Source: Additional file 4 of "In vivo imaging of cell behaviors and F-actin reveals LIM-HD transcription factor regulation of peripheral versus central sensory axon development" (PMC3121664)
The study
The authors film single Rohon-Beard (RB) sensory neurons in living, anaesthetised zebrafish embryos. In wild type, each RB neuron has a cell body in the dorsal spinal cord, ascending and descending central axons that run lengthwise in the spinal cord, and one peripheral axon that leaves the cord and branches in the skin. They test what LIM homeodomain (LIM-HD) transcription factors do in this development.

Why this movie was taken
It is one of the recordings of neurons with disrupted LIM-HD activity. The embryo was injected at the one-cell stage with mRNA for DN-CLIM, a dominant negative LIM cofactor. A few RB neurons carry TagRFP-CAAX (shown in grey), a membrane-targeted fluorophore that outlines the whole cell; it does not report actin. Single panel, confocal projections, dorsal-lateral view, anterior to the left. One image per minute, about 18 to 23.5 hours post-fertilization; the printed clock runs from 0 to 333 min. Scale bar 25 µm.

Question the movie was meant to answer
How do the cell body, axons and protrusions of an RB neuron behave over time when LIM-HD activity is disrupted?

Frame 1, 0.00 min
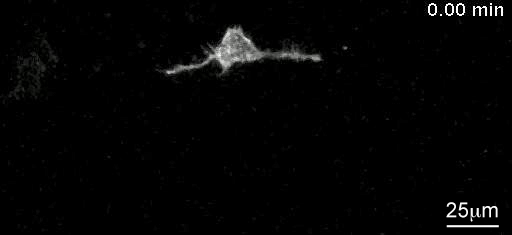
This Rohon-Beard neuron has already polarised along the cord and started both central axons, but it has no peripheral axon yet. The ascending (anterior) axon reaches roughly 25 µm from the cell body and the descending one about 30 µm, both running lengthwise as expected for central axons. Short, filopodia-like protrusions stud the dorsal edge of the soma, the base of the ascending axon and the descending shaft. A small tapered protrusion also points away from the opposite, presumably ventral, side of the soma; it could be an early attempt at a peripheral axon or just a transient protrusion.

Normally the central axons carry touch information within the spinal cord, while a peripheral axon exits the cord and arborises in the skin to detect touch. One cell must therefore build axons that respond differently to the same surroundings. LIM-HD factors such as Islet proteins need CLIM cofactors to assemble working transcriptional complexes. DN-CLIM occupies their LIM domains without supporting those complexes, so it should disturb many LIM-HD targets at once, and in other cells of the embryo too.

Earlier work linked this disruption to missing peripheral axons. The film can test whether such axons never start, or start and fail. TagRFP-CAAX shows membrane shape only, so the actin behind these protrusions is inferred.

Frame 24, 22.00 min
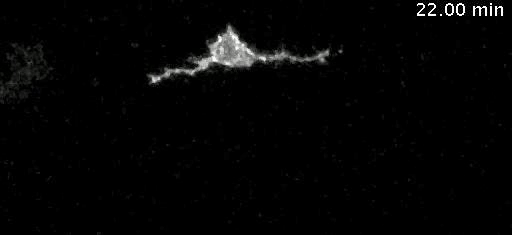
The neuron keeps building its central axons while the soma still fails to produce a lasting peripheral outgrowth. Relative to the soma, each axon gains roughly 6 µm, mostly after the first 7–10 min, when the tips hardly advance. The ascending tip then lengthens irregularly, spreading into a broader growth cone with fine protrusions at 18 min before pushing on. Such pausing and advancing probably reflects cycles of actin-based exploration followed by microtubule entry into the consolidated shaft. DN-CLIM has therefore not blocked outgrowth in general.

The ventral protrusion I noted as a possible peripheral axon shrinks within minutes and is gone by about 11 min, so it was transient. Later bumps along that edge stay short. On the dorsal side, the blunt crown of protrusions gives way to one pointed apex that persists without extending. The soma membrane is thus still dynamic, but nothing has stabilised into a new axon; 22 min is too short to say that initiation has failed.

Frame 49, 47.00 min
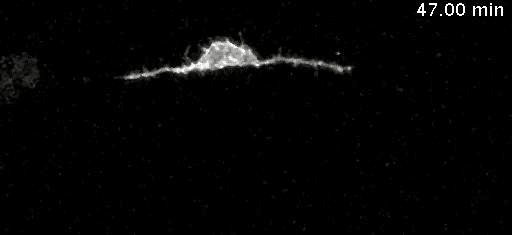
The neuron commits still more of its growth to the central axons, while its soma flattens along the same axis. Against a fixed spot in the tissue, each axon gains roughly 11 µm. The descending growth cone sends out ventral side protrusions from 26 min, loses them by about 37 min, and stays broad at 39–43 min. By 47 min both tips have narrowed and advanced quickly, as in the explore-then-consolidate cycle suggested earlier.

The soma changes from a tall triangle to a low dome, about a third shorter and drawn out toward both axon bases, and the ascending shaft straightens. Axial tension from the advancing growth cones could do this, but pressure from neighbouring cells or a turn of the soma relative to the view could also contribute.

The persistent dorsal apex rounds off by about 37 min; a smaller point returns at 41–46 min and is absorbed by 47 min. A thin ventral spike near the descending axon's base at 39 min shortens and is gone by 47 min. The soma still explores, but no peripheral axon has stabilised.

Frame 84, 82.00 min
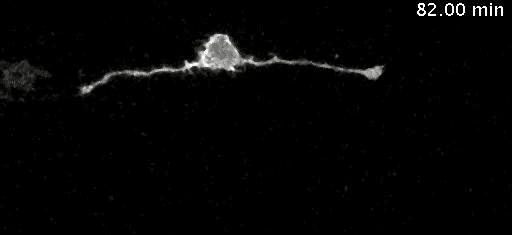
The central axons extend further, faster than before, and the soma again tries, but fails, to establish a ventral outgrowth. Each axon gains roughly 17–20 µm in these 35 min. The descending growth cone first stalls, then sends a fine process ahead at 59 min. By 65 min thicker axon occupies roughly that position, fitting the explore-then-consolidate cycle, and by 82 min the cone has broadened again. From about 70 min the ascending tip angles ventrally, perhaps following a local substrate; it is still a central axon, not evidence of a peripheral one.

Meanwhile the soma becomes taller and more compact. Because it does so while both axons advance, simple towing by the growth cones now looks a weaker explanation for its earlier flattening.

A blunt ventral stub is present at 56 min. At 76 min the ventral membrane carries a stubby protrusion and a thin filament about 6 µm long; by 82 min only short stubs remain. The neuron can thus put out ventral protrusions, but none lasts or thickens into a peripheral axon.

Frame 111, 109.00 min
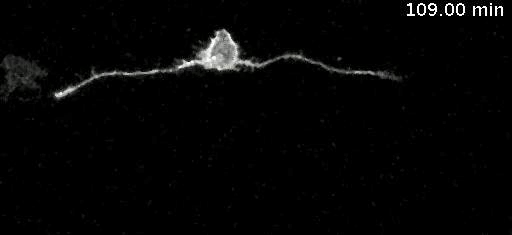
The two central axons advance out of phase, while the soma goes through bursts of exploration that again produce no lasting peripheral axon. The ascending axon gains about 14 µm, more than half of it in the first 10 min. The descending growth cone stalls until 95 min, splays into a fork by 100 min, then advances, netting about 7 µm. This mismatch suggests that local adhesion and cytoskeletal state set each cone's pace, rather than membrane supply from the soma alone. The descending tip dims as it advances, so it may be thinning or moving out of the imaged depth.

The descending shaft bows dorsally during and after the stall, probably pushed by neighbouring tissue or carrying slack.

At 86 min the ventral soma suddenly bears a slender filament about 9 µm long, which is only a stub a minute later. A spike at 95 min precedes several protrusions by 100 min, alongside others around the soma, and a ventral one stands near the descending base at 106–108 min. By 109 min the ventral edge is nearly smooth again, the soma is narrower and tapered, and ruffled membrane remains at the ascending axon's base. These fast, thin extensions are probably filopodia-like; none thickens or persists as a young axon would.

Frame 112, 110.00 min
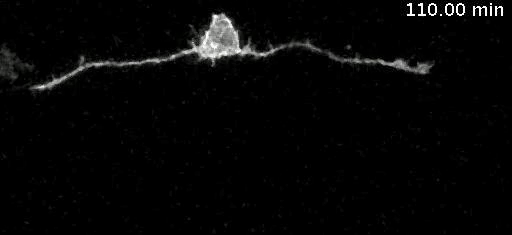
The neuron now shows longer central axons and a fresh set of soma protrusions, but most of this step is not growth. The whole cell appears enlarged together: landmarks spread by about 9% along the cord and 12% across it, and the soma's outline covers about a fifth more area. A change in magnification or a repositioning of the embryo is therefore likely, and lengths from here may read about a tenth too long. Once that is allowed for, the ascending tip lies only 3–4 µm farther out and the descending tip about 7 µm; that is still much for one minute, so the recording may also have paused, and no growth rate should be read from this step.

The descending axon ends in a bright, splayed growth cone. Its earlier dimming was thus probably loss from the imaged depth rather than lasting thinning, and some of its apparent gain may be a tip previously missed. The ascending tip is tapered.

The ruffle at the ascending base has given way to separate filopodia-like spikes, another spike rises near the descending base, and a ventral filament about 3 µm long projects from the soma. The soma still explores ventrally, but this is not yet a peripheral axon.

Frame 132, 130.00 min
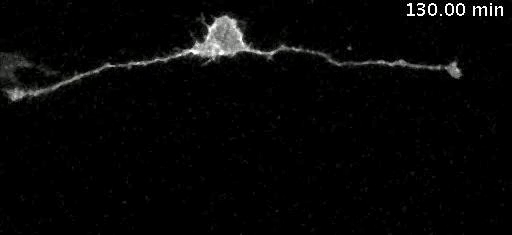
The neuron still elongates both central axons while testing ventral sites without keeping any. The ascending axon gains about 12 µm fairly steadily, even as its growth cone spreads and forks at 120–127 min. Forking therefore need not mean stalling, which qualifies the earlier explore-then-consolidate cycle. Its shaft also straightens, as if the cone were pulling on it. The descending axon advances about 10 µm by 120 min with a tapered tip, then nearly stalls as its cone becomes compact and blunt. The axons remain out of phase, again favouring local control.

The soma's ventral filament shoots out to about 9 µm at 111 min, is a stubby cone by 113 min, and flattens by 123 min. At 120–121 min the base of the descending axon carries a ventral filament about 7 µm long; it is gone by 123 min, but similar filaments stand there again at 124 min. This matters because wild-type peripheral axons can also branch from central axons. New ventral spikes appear on the soma at 126–130 min. In a wild-type neuron filmed in the same study, a dense, persistent tuft of filopodia precedes the peripheral axon; here the filaments stay sparse and brief, so DN-CLIM could be blocking initiation itself or the stabilisation that follows.

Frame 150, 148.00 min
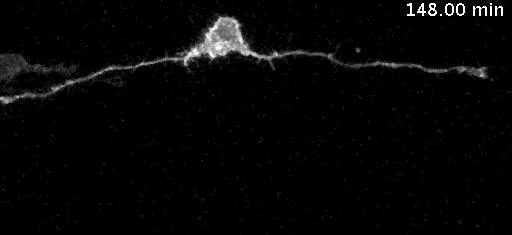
The neuron keeps extending both central axons while its ventral exploration passes from the soma to the axon bases. The descending cone stays stalled until about 134–136 min, when it splays and sends a fine, dorsally curved process ahead. It then advances steadily with a splayed tip, netting roughly 10 µm. The axon covers that distance without following the process's curve, so such a process probably samples territory rather than fixing the route. The ascending tip reaches the edge of the imaged field by about 142 min, so its growth is now only a minimum.

Beneath the soma a filament roughly 6 µm long appears at 132 min and is a stub a minute later; short ventral stubs and a faint filament follow at 134–140 min and are nearly gone by 142 min. By 143–145 min, looping filaments appear near the ascending base. At 148 min that base bears a hooked ventral spike, and the proximal descending axon a straight one about 6 µm long. Both sites could in principle form a peripheral branch, but these spikes are only minutes old and earlier ones failed, so neither is evidence of one.

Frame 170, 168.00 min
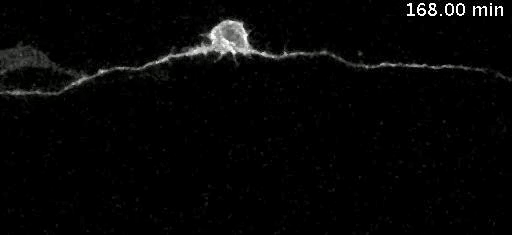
The neuron shifts its ventral exploration from the axon bases back to the soma and makes its longest ventral filament so far, while its descending axon grows on. Both spikes I flagged at 148 min fail. The descending one first lengthens to about 8 µm at 149 min and is a stub by 151 min; the one at the ascending base straightens by 151 min and is gone by 155 min.

At 152–153 min a thin filament arcs beneath the soma, running parallel to the cord and reaching roughly 13 and then 17 µm; by 154 min only short curved pieces remain. From 157 min the ventral soma carries a changing cluster, with a straight filament of 9–10 µm at 163 min that shortens again and protrusions of about 5 µm by 168 min. Extension is thus fast and probably actin-driven, but these filaments stay slender: none gains a growth cone or a thick base.

The descending tip advances at least 7 µm and reaches the field's edge by about 158–161 min, so neither growth cone can now be followed. The kinked descending shaft smooths by 168 min, consistent with tension. The soma becomes rounder and more distinct from the axon bases. A neighbouring cell's process now appears to meet the ascending axon, but a projection cannot prove contact.

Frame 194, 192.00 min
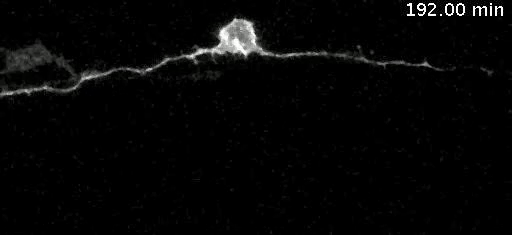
The neuron keeps turning over ventral protrusions without keeping any, while a neighbour's axon probably grows past beneath it. The soma's cluster is lost by 172 min, leaving one spike near the descending base. New spikes form by 176 min; one beneath the soma reaches about 8–10 µm at 177 min, and they shrink to stubs by 180 min. A filament of similar length stands under the soma at 187 min, and another at 190 min with a second at the ascending base. By 192 min only short spikes remain, mainly at that base. Each long filament lasts only a few minutes.

Membrane signal concentrates in the ventral soma from 184 min, becoming an oblique streak at 192 min. It could be a fold, internal membrane, or a protrusion pointing toward the viewer, so this projection could hide a lateral attempt.

Below the ascending axon, a faint, blunt-tipped process advances posteriorly by roughly 15–20 µm. It is probably the anterior neighbour's descending growth cone, suggesting that the surrounding tissue still supports central growth. Our neuron's distal descending axon becomes dim and broken by 192 min; it has probably left the imaged depth, though thinning or retraction remains possible.

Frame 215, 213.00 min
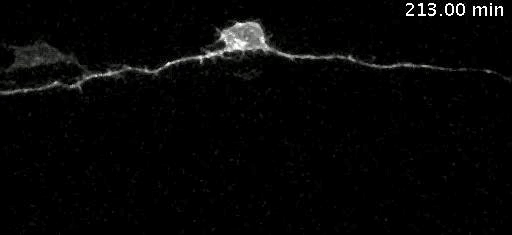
The neuron makes a branched ventral attempt at the ascending axon's base, yet loses it within minutes. A swelling there at 199 min gives rise by 203 min to two ventral filaments roughly 7–9 µm long. One still stands at 205 min, but by 206 min only a stub remains, and by 213 min a short spike. The longer filament's end overlaps the neighbour's faint growth cone in projection, so its exact reach is uncertain. This matches the reach of earlier filaments rather than exceeding it, and like them it neither thickened nor formed a growth cone. Spikes beneath the soma also turn over, including one near the descending base at 209 min.

The oblique streak I noted is gone by about 195 min, leaving no axon; a lateral attempt now looks less likely. The soma then broadens toward its ascending side.

The descending axon is again visible as a continuous process to the field's edge at 213 min, so its earlier broken look was probably loss from the imaged depth, not retraction. Beneath the soma, the neighbour's growth cone advances another 12–16 µm posteriorly, supporting a substrate permissive for central growth.

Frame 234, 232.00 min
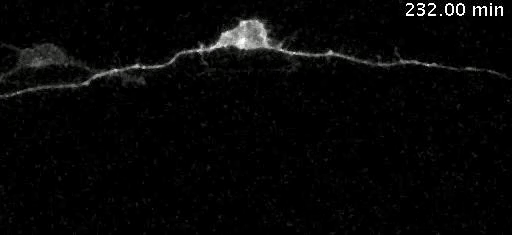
The neuron holds a ventral protrusion far longer than before without turning it into an axon. On the ascending axon near its base, a club-tipped spike is clear by 216 min and stays at that site, minute after minute, to at least 229 min, lengthening from about 4 to 7 µm. It then thins and splits into finer filaments, and at 232 min a faint process roughly 5–7 µm long remains. Ventral attempts can therefore last a quarter of an hour, which qualifies my account of rapid loss. It still never gains a thick shaft or a growth cone. Its tip overlaps a faint neighbouring axon, so some apparent length could belong to that axon.

Beneath the soma, a filament at 226 min reaches about 10 µm by 228 min, looks looped at 229 min, extends again at 230–231 min and is gone by 232 min. A ventral spike on the proximal descending axon is brief. From about 223 min the soma leans toward its ascending base, while the kinked ascending shaft straightens, perhaps under tension.

The faint growth cone beneath the soma moves roughly 15 µm posteriorly. A second appears behind it, below the ascending axon, so my assigning the first to the visible anterior neighbour is now uncertain; it may come from a cell farther anterior.

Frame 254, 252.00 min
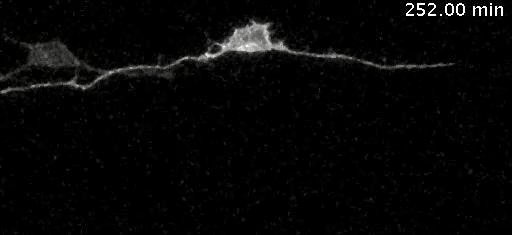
The neuron makes another branched ventral attempt at the ascending axon's base, but again dismantles it. The process I flagged at 232 min is a faint spike at 234 min and gone by 235 min, so that site carried a process for nearly 20 min without producing an axon. At 237–239 min filaments of about 8 µm stand beneath the soma. At 241–243 min, roughly the old ascending site bears a forked process, its longer arm about 10–12 µm; by 245 min only a stub remains and by 249 min even that is lost. That base is probably still permissive for actin-driven protrusion, yet nothing built there becomes a lasting branch. At 252 min it instead carries a looped dorsal membrane profile, while short dorsal spikes roughen the soma.

The distal descending axon fades before the field's edge. Faint traces farther out until 245 min favour loss from the imaged depth, although retraction remains possible.

Below the ascending axon, the second faint growth cone moves slowly until about 240 min, then faster, netting roughly 10 µm posteriorly. The surrounding cord therefore still supports central growth.

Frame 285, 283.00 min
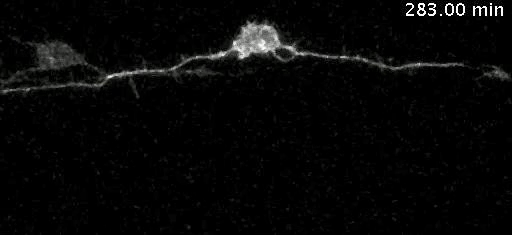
The neuron spreads its exploration along both axon shafts as well as the soma, still without establishing a peripheral axon. The looped membrane at the ascending base is gone by 262 min. A thin ventral filament about 10 µm long slants from the soma near the descending base at 258–259 min and is gone by 260 min. Spikes then appear on both shafts, including a ventral one on the distal ascending axon that lasts from 260 to 266 min. At 282 min a ventral process starts on the ascending shaft well anterior to the soma and is roughly 10 µm long at 283 min, too young to judge. The descending base carries a closed loop, perhaps formed when a ventral filament seen beneath the soma at 277–278 min, or one like it, curled back onto the axon. The soma rounds up and its surface roughens with short protrusions.

From 273 min a splayed process enters from the posterior and advances anteriorly, reaching roughly 10 µm into view. It is probably another neuron's ascending growth cone, though our own descending tip returning is possible. The second faint growth cone gains about 15–20 µm posteriorly, so the surroundings still support central growth.

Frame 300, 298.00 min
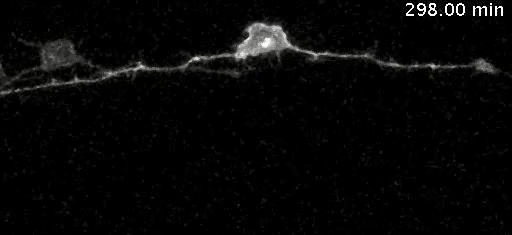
The neuron still starts ventral processes at several sites, but keeps none. The ascending-shaft process I left undecided shortens at 284 min and is a mere bump by 285 min, as the loop at the descending base opens and goes. Nearly the same stretch of ascending shaft sprouts a short process at 288 min, gone by 290 min, and again a stub at 293 min that grows to about 9 µm at 294 min and a curved process roughly 12–15 µm long at 295 min, before collapsing to a stub by 297–298 min. This favours repeated use of a permissive site, with rapid, probably actin-driven extension that is never converted into a lasting branch.

Beneath the soma, filaments sprout from 291 min, and thin ones remain at 298 min. Meanwhile the dorsal spikes disappear and, by 294 min, membrane signal condenses into a compact spot, perhaps internal membrane or a protrusion seen end-on.

The posterior growth cone advances anteriorly by about 8 µm relative to the soma, until it overlaps the descending axon. Its trailing posterior process favours another neuron's ascending axon over our own tip retracting. The faint cone beneath the ascending axon slims, probes ahead, then partly withdraws, netting about 6 µm.

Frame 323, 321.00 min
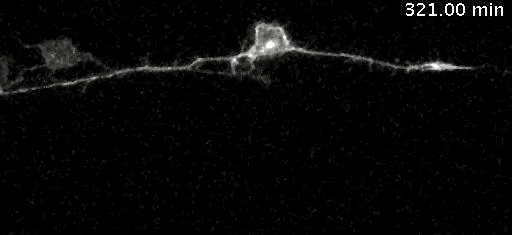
The neuron keeps renewing ventral processes at its favoured sites, some now held for several minutes. The ascending shaft puts out another process about 10 µm long at 299–300 min, near where the last ones collapsed; it is gone by 304 min. An oblique filament at the ascending base stands from about 301 to 309 min, and one near the descending base, 8–9 µm long at 305 min, remains until about 313 min. Neither thickens. A small loop at 315–317 min gives way by 321 min to looped ventral processes reaching roughly 7–8 µm, too new to call a peripheral axon. A dorsal spike on the descending shaft at 302 min is gone by 306 min, so exploration is not confined to ventral sites.

The soma becomes narrower and taller as its ascending flank thins. Its bright ventral spot persists throughout, favouring internal membrane, perhaps Golgi or endosomes, over an end-on protrusion.

The splayed structure on the descending axon moves roughly 20 µm anteriorly and becomes a spindle with a tapering posterior tail. This fits another neuron's ascending growth cone following the axon, but the tail fades before the field's edge, so retraction of our own axon is less excluded than I implied. The faint cone beneath the soma resumes its posterior advance, by roughly 10 µm.

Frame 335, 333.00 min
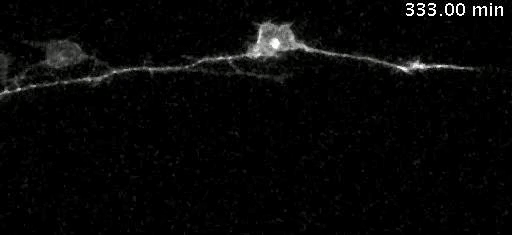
The neuron reaches the end of the recording with two long central axons and no established peripheral axon. The looped processes I left undecided at 321 min shorten over the next minutes and are gone by 325 min. By 329 min a thin ventral filament, roughly 5–7 µm long, links the ascending axon to the faint axon below in projection. A similar one is there at 332–333 min, too young and slender to call an axon, and contact is unproven. Across the film, ventral protrusions keep forming but none develops into a peripheral axon. That could mean attempts that fail to consolidate, or ordinary filopodial exploration by a neuron that never initiates one.

The soma sprouts dorsal spikes and indents between them. Its bright ventral spot breaks up, then rounds into one, as mobile internal membrane might.

The growth cone on the descending axon advances about 12 µm anteriorly while its bright trailing process lengthens, strengthening the case for another neuron's ascending axon over retraction of our own. RB central axons are known to fasciculate (PMC5397401), so it may be using ours as a track. The faint cone beneath the soma gains roughly 6 µm posteriorly, so central growth nearby remains possible.

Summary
A Rohon-Beard neuron normally builds two central axons within the cord and a peripheral axon to the skin. This DN-CLIM neuron continued only the central programme. At 0 min both central axons were short; their growth cones paused, splayed and advanced, fastest at 47–82 min (17–20 µm each), until the ascending tip left view by about 142 min and the descending by 158–161 min. At 109–110 min the whole cell enlarged together by about a tenth, probably from changed magnification or repositioning, so that step gives no growth rate and later lengths may read long.

The soma, axon bases and shafts repeatedly extended slender ventral processes. Most lasted minutes, including filaments of about 9 µm at 86, 111 and 163 min, a 17 µm arc at 153 min and a 12–15 µm process at 295 min; one club-tipped spike held from 216 to at least 229 min. None thickened or formed a growth cone, and at 333 min only a thin, young ventral filament was present. Actin probably drives these protrusions. They may be peripheral attempts that fail to consolidate, or ordinary exploration without true initiation. The soma changed shape without migrating relative to its neighbour. Faint growth cones nearby, probably of other neurons, also advanced, so the surrounding tissue still permitted central growth.

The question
With LIM-HD activity disrupted, this neuron grows both central axons and keeps a restless, protrusive soma, but establishes no visible peripheral axon in 333 min. The movie answers the descriptive question largely, but the causal one only partly. Frames at 0, 109 and 158 min show central growth; 152–154, 203–206, 216–235 and 294–297 min show ventral processes and their loss; 252 and 333 min show none established. In the study's wild-type recordings the peripheral axon starts as a dense, bright tuft of filopodia on a thickening stalk, and even there one tuft can fail before another succeeds; this neuron never builds such a tuft. Another DN-CLIM neuron in the study does form a peripheral axon, so one cell cannot stand for the treatment. The distal axons leave view, a projection can hide lateral processes, and DN-CLIM acts embryo-wide, so cell autonomy is untested. Neither the protrusions' peripheral identity nor the missing step is shown directly.

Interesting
1. The ascending base and shaft repeatedly form ventral processes at similar places (base: 203, 216–234, 242 min; shaft: 283, 288, 295, 299 min). Local membrane or adhesion domains may remain competent for branching. Confidence: moderate for recurrence, low for mechanism. Test: map initiation sites in wild-type and DN-CLIM neurons, with actin and EB3 reporters.

2. The two central growth cones advance out of phase, one stalling while the other extends (82–95, 120–134 min). Local adhesion or cytoskeletal state may set their pace. Confidence: moderate, from one cell. Test: track many neurons in three dimensions and disrupt adhesion or actin locally at one cone.

3. A growth cone moves anteriorly along the descending axon (273–333 min), while the soma holds a bright ventral spot from about 294 min. The cone could be another neuron's axon following this one, as RB central axons fasciculate (PMC5397401), though retraction of this axon is not excluded (moderate confidence). The spot could be Golgi or endosomes (low confidence). Test: label neurons in different colours, and add Golgi and endosome markers.

